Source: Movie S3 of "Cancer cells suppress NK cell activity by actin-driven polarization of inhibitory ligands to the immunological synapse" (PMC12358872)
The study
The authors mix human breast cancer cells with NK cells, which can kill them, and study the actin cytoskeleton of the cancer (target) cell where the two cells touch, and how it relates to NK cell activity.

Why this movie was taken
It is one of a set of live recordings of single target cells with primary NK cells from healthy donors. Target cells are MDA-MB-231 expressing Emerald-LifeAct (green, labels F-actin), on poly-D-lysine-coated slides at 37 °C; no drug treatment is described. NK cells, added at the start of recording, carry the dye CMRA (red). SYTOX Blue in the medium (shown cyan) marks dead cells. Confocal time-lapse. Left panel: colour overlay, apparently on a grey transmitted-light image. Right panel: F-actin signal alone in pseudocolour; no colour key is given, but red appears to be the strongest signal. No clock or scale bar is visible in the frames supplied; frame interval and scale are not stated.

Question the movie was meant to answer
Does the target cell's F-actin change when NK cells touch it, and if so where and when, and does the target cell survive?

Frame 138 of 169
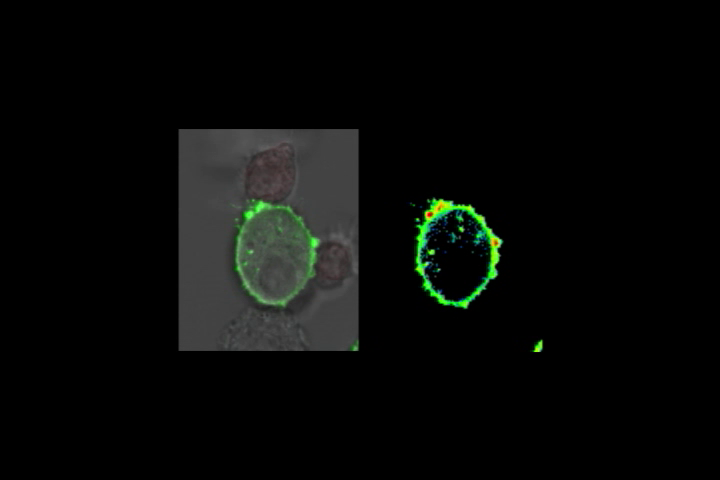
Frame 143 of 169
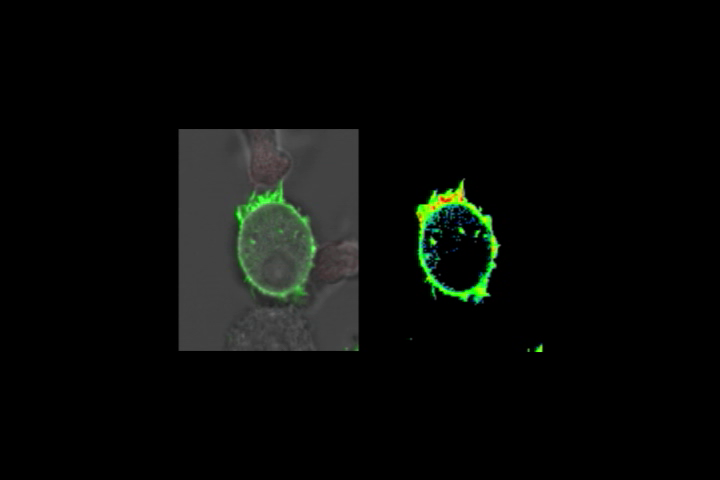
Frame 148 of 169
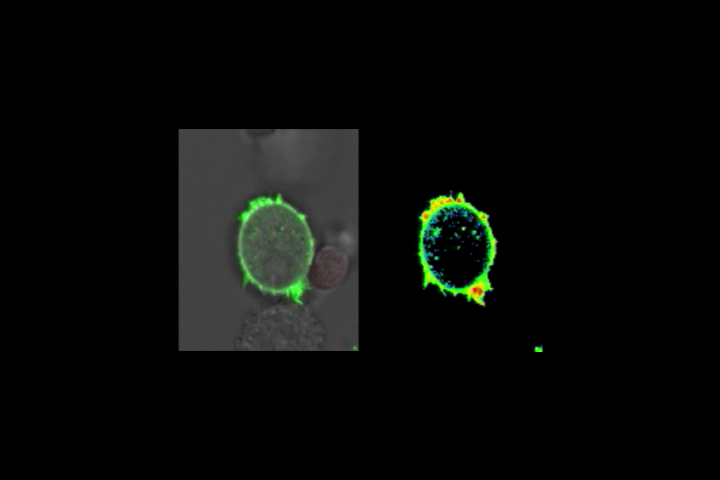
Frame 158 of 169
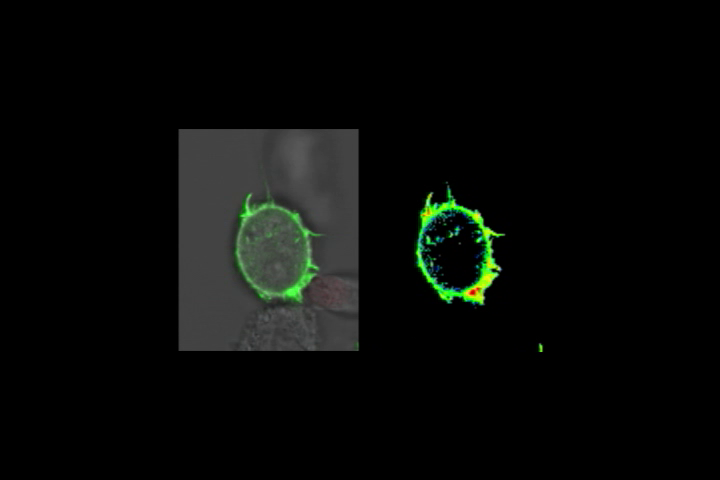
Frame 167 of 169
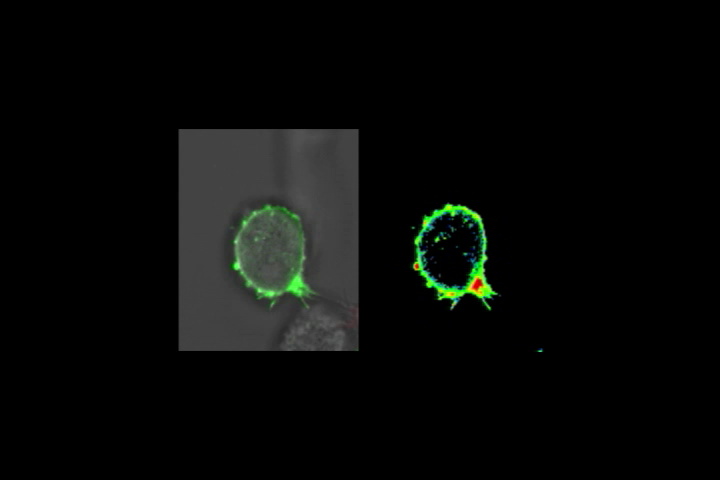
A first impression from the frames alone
Dense F-actin mass is drawn into a cone with a strand to the departing NK cell. Seen: the mass grows at 148, extends up the NK-facing cortex at 158, splits into two foci at 162, then becomes one core in a cone whose tip leads to a thin strand as the NK cell withdraws (167). The target outline becomes pear-shaped toward it. Established: cells can reinforce cortical actin under pulling force, and adherent membranes draw out into tethers. Inference: NK pulling may bundle or recruit target actin, making this a load-bearing anchor rather than only a barrier. The mass existed before withdrawal, so tension is not its only cause.

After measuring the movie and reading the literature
Actin cone stays as NK cell pulls away
In one breast cancer cell, a dense spiky actin mound grew where a natural killer cell was touching and ended as a cone with a faint thread towards the departing killer cell, but the mound formed before the departure and lost rather than gained actin as the killer cell left.

The claim that pulling builds the cone cannot be tested directly here: there is no force control, no actin inhibitor and no depth information. The available evidence, from one cell and one withdrawal, goes mostly against it.

When an NK cell touches this breast cancer cell, the cancer cell heaps up F-actin. The heap at the lower right is real: green excess rose from 24 at frame 138 to 65 at 148 and peaked at 88 at 162, and the pseudocolour panel agrees. Whole-cortex signal was steady, which excludes bleaching. The spread at 158, two foci at 162 and single core at 167 are visible.

Each image is repeated four or five times, so the finding spans five time points and the strand is one. The strand is a faint dark line in transmitted light with no LifeAct signal. It could be a membrane tether, an NK retraction fibre or a halo. The granular cell moved in the same interval.

Most of the mass, and a cone reaching almost as far (64 against 66 px), existed at 148-153, before withdrawal. When the red NK body moved from about 7 to 48 px away, actin fell in nine of nine measures anchored to the cell outline or the mass. One earlier sector measure rose, but its inner edge shifts with the cone's shape. Earlier traction by the attached NK cell is not excluded. The mass also began in a crevice facing the granular cell, about 20 px from the red body, so that cell may contribute.

Movie S2 has one target with cones and strands over several time points. Separation and actin were uncorrelated (rho 0.20, p=0.39, 20 time points); of 11 steps with growing separation, actin rose in five and fell in six. A focal shift at 209 is possible. Movie S1 shows similar mounds in one target. No dense mound preceded death in the frames viewed of the three death movies, though S5 has a faint pointed bulge.

The likeliest account is the authors' own contact-induced synaptic actin, which they say persists until detachment. Its shaping by residual adhesion is inferred. Supplementary Fig. S1C prints this very cone, labelled as dissociation of contact 3. Thin tethers between NK cells and targets are known (PMC3480409). What is left as new is small: a LifeAct-negative thread starting at a cone tip, at one time point here and in one S2 target. Whether the cone bears load needs controlled pulling with faster, three-dimensional imaging.

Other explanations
Alternatives for the cause of the mass: (1) NK pulling recruits or bundles target actin into a load-bearing anchor, 10%. For: single core and sharper tip at the strand frame; one sector measure rose; in S2 large cones coincide with strands at 190-205, and S2 sector actin rose 17.1 to 26.3 on one gap increase (15 to 21 px). Against: actin fell in 9 of 9 cell- or mass-anchored measures; in S2 separation and actin are uncorrelated (levels rho 0.20, p=0.39; changes rho -0.13, p=0.59; of 11 steps with a gap increase of at least 3 px, actin rose in 5 and fell in 6). S2 limits: one cell, red-mask gap, and a 9 px target shift at 209 that may be a focal change. Earlier pulling is not excluded. (2) Response mainly to the unlabelled granular cell, 15%. For: mass begins at 143 beside it. Against: it touched the target at 124-138 without a mass; the mass extends up the NK-facing side at 158-162. Separate questions: the strand is a halo or an unrelated NK fibre lined up with the tip, about 20% (1 time point, 5-8 grey levels; but comparable faint lines recur in S2). Actin moving in or out of one confocal slice could cause the rise or fall; untestable here.

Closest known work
PMC12358872 (source, opened): the same cone is printed in SI Fig. S1C and persistence until detachment is stated; it lacks only the strand and any mechanical reading. PMC3480409 (opened, passages): NK cells and targets are joined by thin membranous tethers (nanotubes, 20-200 nm, up to several cell diameters); same thread-like link, but actin at the target root is not addressed in the passages read. PMC10585106 (opened, passages): review of target-side actin, citing pushing and pulling by cytotoxic lymphocytes; no cone at detachment found there. PMC6689027 (abstract only): pulling filopodia tips with beads sustains filopodial growth; a lead only. PMC8181408 (abstract only): CLL targets accumulate actin at NK contact. Left as new: only the description of a LifeAct-negative thread at a cone tip, in 1 time point here and in one S2 target; the pulling claim is untested.

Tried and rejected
LifeAct-filled strand: rejected in this movie; in S2 lines at 185-214 carry no clear green excess beyond the cone, though a short faint green stub appears at 315. Actin gain on withdrawal: rejected in 9 of 9 anchored measures; the one contrary measure is the earlier sector sum. Separation predicting actin in S2: no correlation. Bleaching or display change: rejected. Drift was controlled with the fitted outline. First segmentation stopped at frame 129, redone; first S2 segmentation failed, replaced by a ring fit.

